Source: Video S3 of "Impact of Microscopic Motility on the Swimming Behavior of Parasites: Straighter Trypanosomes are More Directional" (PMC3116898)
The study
The authors film single bloodstream-form Trypanosoma brucei brucei (wild type, strain Lister 427, MITat 1.2) swimming in HMI-9 culture medium between a slide and a coverslip at room temperature, and ask how microscopic cell movements relate to the path a cell takes. The single flagellum emerges near the base of the cell and runs along the whole body, which tapers toward the flagellum tip.

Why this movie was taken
Each cell was first tracked to class its swimming mode, then filmed at higher speed and magnification. This one was classed as a 'persistent walker', the authors' name for cells that keep their direction. Single panel, transmitted light, no fluorescent marker; images in this study were taken slightly out of focus to raise contrast. 60x oil objective, 1000 frames per second (1 ms apart). The file repeats frames (about 500 distinct of 3000), and whether any recorded frames were skipped is not stated. No clock or scale bar is visible in the frames supplied.

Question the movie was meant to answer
How do the shape of the cell and the positions of its two ends change over time as it swims?

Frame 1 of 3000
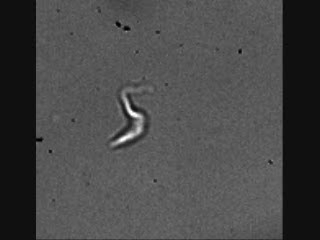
A single bloodstream-form trypanosome bends its whole body with one flagellum, which emerges near the thick posterior end and runs along the cell to the thin anterior tip. From other work, dynein motors slide the microtubule doublets of its 9+2 axoneme. A paraflagellar rod runs beside the axoneme, and an attachment zone ties both to the cell, so each flagellar bend also bends the microtubule-lined body. Waves usually start at the tip and travel to the base, pulling the cell tip-first, while occasional base-to-tip waves can reorient it. At this size viscosity overwhelms inertia, so the cell moves only while it deforms, and the sequence of shapes sets the path. The experiment follows shape and both ends in a cell that keeps its direction.

Here the cell is caught strongly bent: the thick posterior part is fairly straight, the mid-body curves sharply, and further forward it bends the opposite way before the thin anterior part turns aside almost at a right angle. Alternating bends fit a wave occupying the flagellum. The faint anterior end is probably mostly flagellum with little cell body, perhaps also tilted out of the focal plane. One frame cannot show which way the bends travel or the cell swims.

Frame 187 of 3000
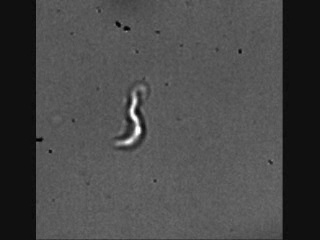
The flagellum is passing bends from tip toward base, the direction that pulls a trypanosome tip-first. The forward bend moves back along the body and becomes shallower. The mid-body bend also shifts backward and spreads into the once-straight posterior part, which now curves. Meanwhile the anterior end swings from sideways to nearly in line with the body, then its tip hooks over, perhaps starting the next bend. Dynein sliding is probably switching between opposing doublets successively nearer the base, with the attached body bending in turn.

Both ends have moved, but the posterior end only slightly. The tip reached forward and was then drawn back, so there is little net advance yet. The file shows each recorded image three times, so with none skipped this spans about 62 ms, roughly one beat at the 15 to 20 Hz reported for T. brucei tip-to-base beating [PMC6737910]. The anterior part beyond the forward bend is now brighter, so its earlier faintness was probably partly tilt out of focus. The bending is therefore probably three-dimensional, and cell rotation may contribute to the flattening.

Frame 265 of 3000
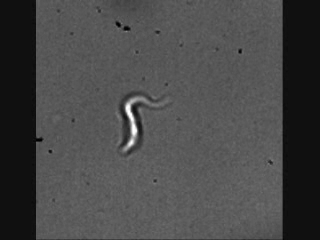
The flagellum carries on its tip-to-base beat: the hook at the anterior end has opened into a broad bend that now reaches the thicker body, and an opposite bend has formed behind the tip. The hook curves the same way as the earlier forward bend and has joined it, so the next half-wave is this newer, opposite bend, not the hook as I suggested. Dynein activity has probably switched sides near the tip while the earlier bend is still travelling backward.

The tip first folds back, then sweeps outward, slowing late in the interval (about 26 ms in all). Meanwhile the posterior bend flattens and the posterior end swings more into line, turning opposite to the anterior part, as expected when viscous forces and torques must balance. The mid-body barely shifts, so large end movements still bring little net advance. The distal flagellum is now visible at greater length, probably because it lies closer to the focal plane.

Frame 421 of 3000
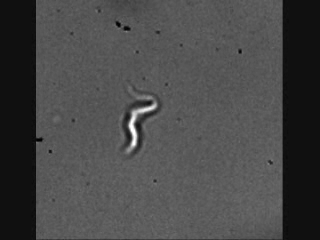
The flagellum is now bending strongly through the depth of the medium, so the beat is clearly three-dimensional. The distal flagellum first straightens, then its far end becomes a bright dot, as expected if it points along the optical axis. The visible part anterior to the forward bend shortens over roughly 30 ms, then within about 10 ms the thin tip comes clearly into view, folded back and leaning to the other side. The opposite bend behind the tip has probably grown out of plane into this hairpin, and a new reverse bend is forming nearer the tip. Cell rotation may have turned the fold into view; which way in depth it swung is unclear.

Tip-to-base travel continues: the forward bend spreads back into the mid-body, and the posterior bend moves nearer the posterior end. That end barely moves during these 52 ms, so the thin anterior part takes most of the displacement and net advance remains small.

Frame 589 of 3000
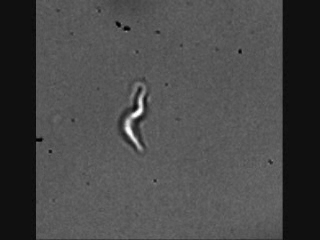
The flagellum completes another clear round of tip-to-base bending. The hairpin opens within about 17 ms into a moderate bend that passes onto thicker body, while the reverse bend suspected near the tip deepens and moves back behind it. The older mid-body bend shifts posteriorly and broadens, and the small posterior bend runs out at the end, which leaves that region straighter.

The tip first reaches forward, then hooks over and folds back along the cell during the last 18 ms or so. This fold turns the same way as the former hairpin, with the reverse bend between them, so dynein activity has probably switched sides again near the tip. The reverse bend is now almost flat, perhaps resisted by the stiffer body or turned out of view by rotation.

The posterior end now swings clearly sideways, across to the other side of the cell's axis, unlike in the previous interval. Arriving waves could carry it there, and cell rotation could contribute. It advances only slightly in these 56 ms, so most displacement is still shape change rather than net progress.

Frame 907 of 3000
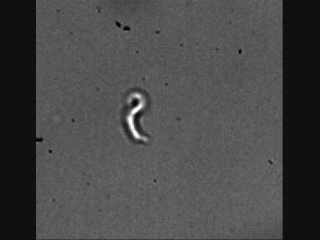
The flagellum runs another strong, three-dimensional beat that shortens the cell from both ends. The tip fold opens within about 19 ms and the tip sweeps outward to full reach by about 36 ms. Meanwhile the fold becomes a sharp bend that moves back onto thicker body and appears to merge with the same-sense forward bend. The flat reverse bend between them disappears, so it did not develop into the separate half-wave I expected.

The far end then becomes a bright dot and the distal part shortens, probably tilting along the optical axis again, before reappearing as a tight loop. This could be a true coil or a helical turn seen partly end-on. Part of the mid-body curvature passes backward and sharpens into a hook at the posterior end, which persists.

The posterior end is drawn forward mainly in the second half of these 106 ms, its clearest advance so far. However, the mid-body shifts much less and the anterior end has folded back, so much of this is shortening rather than swimming progress.

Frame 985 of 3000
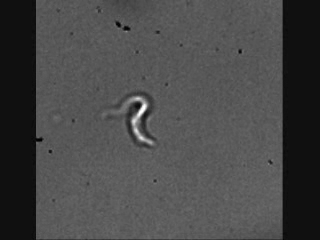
The flagellum unfolds its forward loop in about 26 ms, and the body recoils. The loop opens into a hook while the thin distal flagellum emerges from beside the body, reaching out quickly in the first 10 ms or so and then slowing. Its gradual, faint appearance favours the helical-turn reading over a closed coil: the distal part was probably hidden above or below the body, or tilted steeply in depth.

A reverse bend now separates the hook from the distal flagellum, so dynein activity near the tip has probably switched sides again, although rotation could also have brought an existing bend into view. The mid-body bend sharpens without clearly moving backward, while the posterior hook opens and that end extends. The whole posture, posterior end included, is close to a mirror image of the hook opening just before frame 265, about a quarter of a second earlier. A cell that had meanwhile turned about its long axis could look like this.

As the tip reaches out to one side, the mid-body shifts the opposite way and the posterior end slips back. This fits the force balance expected at low Reynolds number and undoes part of the previous advance.

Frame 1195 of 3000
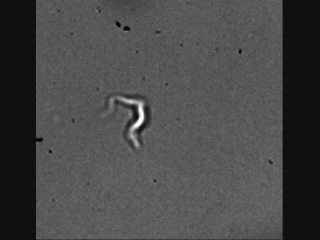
The flagellum continues its tip-to-base beat, now carrying a strong bend pair through the thick body. Over about 70 ms, the forward hook sharpens into a roughly right-angled corner on thicker body. Its curvature then spreads into the mid-body, while the opposite mid-body bend moves back towards the posterior end, mostly in the last 25 ms. That end swings sideways as the bend arrives.

Near the tip, the reverse bend flattens within about 12 ms, so it does not visibly travel back as a half-wave. A new bend with the same sense as the forward one replaces it and persists. With only a straight stretch visible between these two bends, the intervening opposite curvature probably lies in depth, as in a helical wave. A bright spot and faint tip at about 40 to 50 ms support out-of-plane tilt, though cell rotation could contribute.

The tip first draws inward, sweeps out to full reach, then folds back. The posterior end slips slightly back before swinging, so the cell gains little net advance.

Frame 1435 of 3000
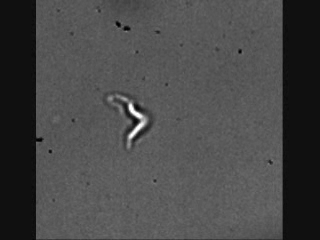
The flagellum keeps sending bends from tip to base, and the opposite half-wave that I suggested lay in depth now becomes visible in the image plane. About 40 ms in, a reverse bend appears on the thicker body between the tip fold and the old forward corner. It may have grown there or been turned into view by rotation. The abrupt dimming just anterior to it suggests that the front of the cell lies at a different focal level, as in a helical wave.

The corner moves back into the posterior half, mostly in the first 26 to 40 ms. Shape then changes little until the last 15 ms or so, when the corner sharpens again. The posterior bend moves closer to its end, which swings sideways without clearly advancing.

The fold persists while the distal flagellum draws in beside the body, its turn ending as a bright spot that suggests tilt along the optical axis. The tip starts no new outward sweep in these 80 ms, longer than some of its earlier beats took, so wave progress is slower than before.

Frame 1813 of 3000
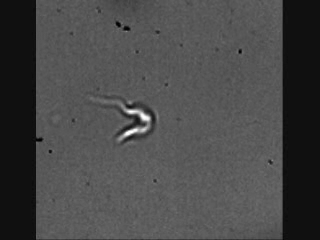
The flagellum ends its slow phase with a new outward sweep of the tip, and the body folds more tightly. For about 60 ms the distal flagellum stays foreshortened: its folded-back part is lost from the posterior-facing side of the front and the end appears as a bright dot, so it probably points along the optical axis. The folded part then reappears faintly on the opposite, outer side, so the fold has reversed its visible sense. Either the next half-wave has formed largely in depth or the cell has turned about its long axis. The fold opens into a short hook and the tip extends rapidly between about 90 and 115 ms.

The posterior bend runs out at its end within about 20 to 40 ms, completing its tip-to-base travel. The reverse bend on the thicker body flattens by about 64 ms, and alternating bends later appear further forward. The corner, however, narrows and rounds into a U without clearly travelling backward, so wave passage here looks uneven.

Both ends move to the same side while the mid-body shifts oppositely, consistent with viscous force balance. Much of this 126 ms displacement is therefore folding, not swimming progress.

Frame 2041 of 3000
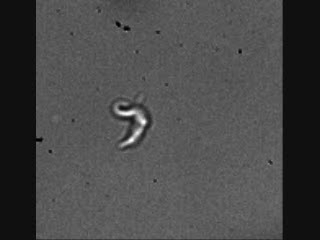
The flagellum sends a new reverse half-wave back from the tip and releases part of the stalled corner. The extended tip hooks outward, away from the posterior half, and folds back within about 26 ms. The fold, opposite in sense to the U, then moves onto thicker body and tightens into a bright loop. Dynein activity has probably switched sides near the tip, with the bend then propagating into the attached body.

My earlier impression of an arrested corner needs refining: the posterior part of the U separates, moves along the posterior half within roughly 26 ms, lingers near that end and flattens in the last 12 ms or so. The sharper anterior part stays behind, so wave passage remains uneven.

The distal flagellum is largely hidden mid-fold, then reappears faintly beside the forward body, consistent with a helical turn through depth. The posterior end swings one way and then back further as the U opens. Over these 76 ms the mid-body shifts only slightly, so the tip's large retraction is mainly folding.

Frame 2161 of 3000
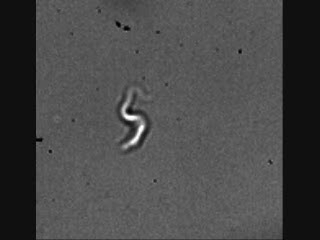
The flagellum keeps feeding bends from tip to base. The tight loop opens steadily over 40 ms into a broader bend and moves closer to the stalled corner, onto thicker body. Meanwhile the distal flagellum emerges from beside the body, reaching out within about 14 ms. By 20 ms its end hooks over with the same sense as the loop, opposite to the corner. Loop and corner therefore alternate, but hook and loop do not: only a nearly straight stretch separates them. The opposite half-wave expected between them is either weak or lies in depth, as the faint, probably tilted hooked end suggests.

The corner softens but barely travels, while a shallow bend forms near the posterior end, perhaps curvature released from the corner. As the tip extends, the posterior end slips backward, then returns in the last 14 ms or so. This recoil fits viscous force balance, and with the mid-body almost stationary, the tip's reach is again mainly unfolding rather than swimming progress.

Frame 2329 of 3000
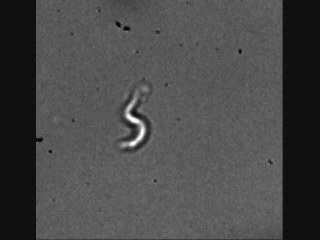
The flagellum fuses two same-sense bends into one and passes it back onto thicker body. Over about 30 ms the loop becomes shallower and the anterior hook, which curves with it, moves back to join it. A single broad bend then shifts posteriorly for the remaining 26 ms or so and tightens, so tip-to-base travel continues.

A slight reverse bend appears near the tip by about 8 ms and flattens by about 33 ms; it may have been too weak to propagate or been rotated out of view. The tip sweeps forward to full reach by about 33 ms, then turns over and draws back. Its end becomes a bright spot, suggesting tilt along the optical axis as the next fold begins.

The corner's curvature spreads into the posterior half, where it merges with the shallow bend in a smooth arc. The posterior end swings only slightly, so there is little net advance in these 56 ms.

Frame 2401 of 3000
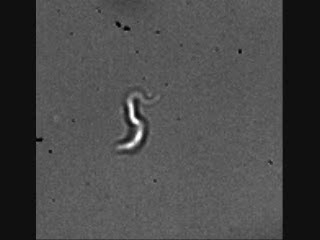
The flagellum develops the fold that began at its far end and adds an opposite bend closer to the tip, while the older bends move back along the body. Within about 14 ms the bright end resolves into a hook, supporting the earlier reading of a fold tilted in depth. The distal flagellum then reaches outward, most clearly around 16 to 20 ms, and a reverse bend appears near the tip. Dynein activity has probably switched sides there, although rotation may have brought existing curvature into view.

The older forward bend moves posteriorly and becomes shallower. It shares the new fold's sense, yet only a nearly straight stretch separates them, so opposite curvature may again lie in depth, as in a helical wave.

The whole posture now nearly repeats the one between frames 187 and 265, about 0.73 s and roughly eight tip folds earlier, after shapes in between that were closer to its mirror image. A slow turn of the cell about its long axis would explain both; in other work forward swimmers turn once per 8±2 beats [PMC3499580].

The posterior arc opens and its end slips slightly backward as the tip emerges sideways. With little mid-body displacement over these 24 ms, this is mostly shape change rather than net progress.

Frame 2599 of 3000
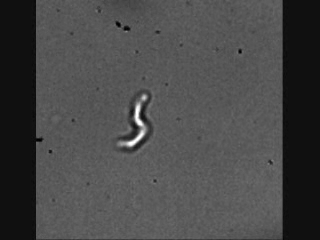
The flagellum merges its two same-sense forward bends and then turns its distal part steeply through depth, so the cell appears to shorten from the front. The fold near the tip moves back onto thicker body and joins the older bend within about 22 ms. No opposite curvature appears between them, which weakens my suggestion of a hidden half-wave there. The merged bend continues posteriorly and broadens, while the reverse bend near the tip straightens without visibly propagating.

The tip reaches full extension by about 22 ms. Its end then becomes a bright dot and the visible anterior part shortens progressively while swinging into line with the body, probably as the next bend forms largely along the optical axis. Rotation could contribute.

The smooth posterior arc divides into two corners with a straighter stretch between them, so curvature again passes unevenly along the thicker body. The posterior end slips back during the tip's reach and returns later; over about 66 ms, net advance remains small.

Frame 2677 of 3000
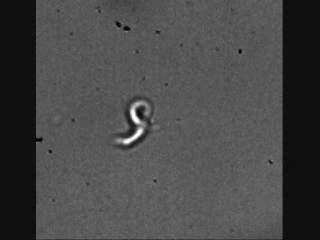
The flagellum swings the bend it had formed through depth into view as a tight loop, then sends out its distal part. For about 11 ms the bright, foreshortened end hardly changes. It then resolves into a hook within about 5 ms and a nearly closed loop by 22 ms, supporting the earlier reading that this fold lay along the optical axis. Active bending and cell rotation could both contribute. The loop continues the sense of the existing forward bend on thicker body, so the two now form one strong curve.

From about 22 ms, the faint distal flagellum emerges beside the mid-body corner and points away from it. Its outward turn opposes the loop, so dynein activity near the tip may have switched sides again, as in earlier unfolding cycles. The dim crossing there fits a helical turn rather than a closed coil.

The posterior corner softens, and its end slips slightly backward as the tip emerges, consistent with viscous recoil. Net advance over 26 ms is negligible.

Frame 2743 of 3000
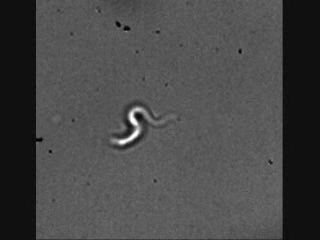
The flagellum unwinds its tight loop into an open wave, and the reverse bend suspected last time is now plain. Within about 8 ms the crossing disappears and one continuous cell can be followed from loop to tip, which supports a helical turn through depth rather than a closed coil. The loop then opens into a broad bend whose crest moves closer to the mid-body corner, as expected for tip-to-base travel.

The distal flagellum extends throughout these 22 ms. The stretch ahead of the reverse bend lengthens, either because that bend is moving back from the tip or because the tip is tilting into the image plane. Dynein activity has therefore probably switched sides there. The end is just starting to turn over in the loop's sense, perhaps beginning the next half-wave.

As the tip reaches outward, the corner softens and the posterior half shifts slightly the opposite way, again fitting viscous recoil. The tip's gain is mostly unfolding, with no net advance.

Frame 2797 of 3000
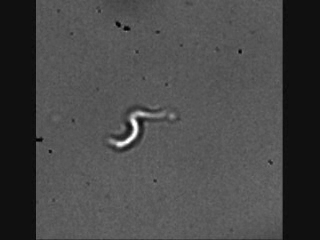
The flagellum passes its forward bend farther onto thicker body while its far end turns steeply through depth, the step that preceded folding in earlier cycles. Over these 18 ms the bend opens from a rounded loop into a shallower corner, slightly closer to the posterior half. The mid-body curvature behind it spreads posteriorly and rounds into a smooth arc, consistent with tip-to-base travel.

The reverse bend near the tip flattens almost completely without clearly travelling back, as in several earlier cycles. It may be too weak to propagate along the stiffer body, or rotation may be turning it out of plane. By about 14 ms the tip's slight turn resolves into a spot, which brightens and is separated from the flagellum by a dim gap. This suggests tilt along the optical axis and supports the start of another half-wave there, although its sense cannot be read.

The tip stops reaching outward, and the posterior end slips back only slightly, so net advance remains negligible.

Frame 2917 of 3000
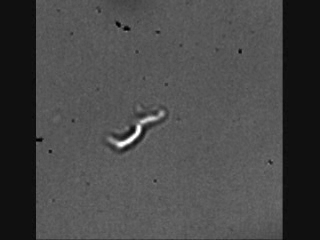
The flagellum brings a new fold into view at its tip, opposite in sense to the forward bend now moving back along the body. For about 33 ms the visible anterior part shortens and swings more into line with the posterior half, keeping a bright end as expected for flagellum tilted along the optical axis. In the last 7 ms or so that end turns over and the faint distal flagellum appears folded back beside the forward body. Active bending and rotation could both reveal it. This corrects my reading at frame 2743: the slight turn in the loop's sense did not become the next visible half-wave. The last five clear tip folds had all turned that way, so this one reverses the visible sense again, as a slow turn of the cell about its long axis would do.

The forward bend travels posteriorly and becomes shallower, with a dim junction suggesting that the parts it joins lie at different depths. Behind it, the smooth arc straightens and its curvature concentrates near the posterior end, consistent with uneven tip-to-base travel. That end hardly moves in these 40 ms, so the tip's retraction is folding, with little net advance.

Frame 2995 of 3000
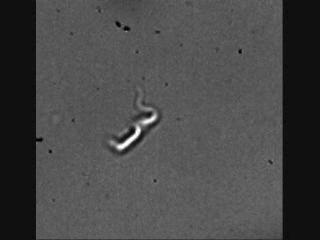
The flagellum opens its new tip fold into an in-plane wave, so the cell now carries clearly alternating bends along its length. Within about 4 ms the bright folded end resolves into a rounded bend joined to the distal flagellum, supporting the earlier tilt reading. Over 26 ms this bend shifts slightly back onto thicker body, while the tip extends outward fairly steadily. A reverse bend, already hinted at, becomes plain behind the tip, and the end now curves slightly in the fold's sense, perhaps the next half-wave. Dynein activity has probably switched sides repeatedly before the older bends cleared the body, with tilt or rotation helping to reveal them. The fold resembles the hairpin at frame 421 again, in shape and in sense.

Behind the fold, the forward bend sharpens without clearly travelling, and its dim junction persists, consistent with parts at different depths. The posterior bend nears its end, shortening the terminal stretch. The posterior half shifts slightly opposite to the tip, fitting viscous recoil, so net advance remains negligible.

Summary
One flagellum, attached along the tapering body, bends the whole cell, and viscosity lets it move only while it deforms. Bends usually started near the thin anterior tip and passed toward the base, the direction known to pull trypanosomes tip-first. Each recorded image appears three times in the file, so with none skipped the movie covers about 1 s. Outside one slow phase a new tip fold came roughly every 60 to 100 ms, or 10 to 16 per second, at or just below the 15 to 20 Hz reported for tip-to-base beating [PMC6737910]. From 0 to 196 ms, successive bends ran back along the body and some ran out at the posterior end. By 302 ms the cell had shortened into a front loop with a posterior hook, then it unfolded and recoiled. From about 400 ms the tip stayed folded, shape change slowed, and a mid-body corner later stalled; the tip swept out again near 570 to 590 ms. Faster folding and unfolding followed to the end, often partly through depth. Dynein activity probably switched sides repeatedly near the tip. Both ends finished close to their starting region, so cyclic shape change far exceeded net progress.

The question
Partly. The cell alternates between extended waves and compact folds, so its end-to-end distance rises and falls: long at frames 1 and 2995, short at 907, intermediate at 2041 and 2599. At most it reaches about three quarters of the cell's contour length. The tip makes the quickest and most frequent excursions. The posterior end often lags or recoils, but it also swings widely: at 907 it lies on the other side of the cell's axis, and by 2041 it has returned. Tilt through depth hides the true tip in several frames, including 2599, so those distances are projections. Similar postures about 0.73 s apart are displaced by only a few per cent of the cell's length, and not tip-first, so this one cell cannot show how shape relates to directional persistence.

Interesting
1. The cell beat for a second almost in place, although it was classed as persistent. The persistent walker tracked in Video S1 covers only about a fifth of a cell length per second, so progress is hard to see at this time scale, but this cell gained even less. Backward slip, weak attachment to the glass or motion in depth could explain this. The small net shift is fairly certain, the cause is not. Longer 3D tracking, with gentle flow or non-adhesive glass, would separate these.

2. Waves passed unevenly: same-sense bends merged, reverse bends near the tip often flattened, and a mid-body corner stalled before releasing part of its curvature. The body is known to damp wave amplitude [PMC3499580], or rotation may hide waves. Tumbling procyclic cells can lock the flagellum's base-side half in a bend for about 100 ms [PMC6737910]; whether this stall is related is a guess. I am moderately confident of the stall, less so of the cause. Curvature maps from 3D imaging, compared with cells with weakened flagellar attachment, could test it.

3. Folds often appeared first as a bright end, then as an in-plane hook or loop, which suggests a three-dimensional beat. Visible folds also kept one sense for several beats before switching, and postures between about 140 and 390 ms were near mirror images of earlier and later ones. A slow turn about the long axis would explain this, roughly one turn in 0.7 to 0.85 s, or about eight to nine beats; forward swimmers elsewhere turn once per 8±2 beats [PMC3499580]. I am fairly confident of the depth and moderately of rotation, because tip and posterior end did not switch together; handedness cannot be read. High-speed holography with an off-axis surface marker would resolve both.

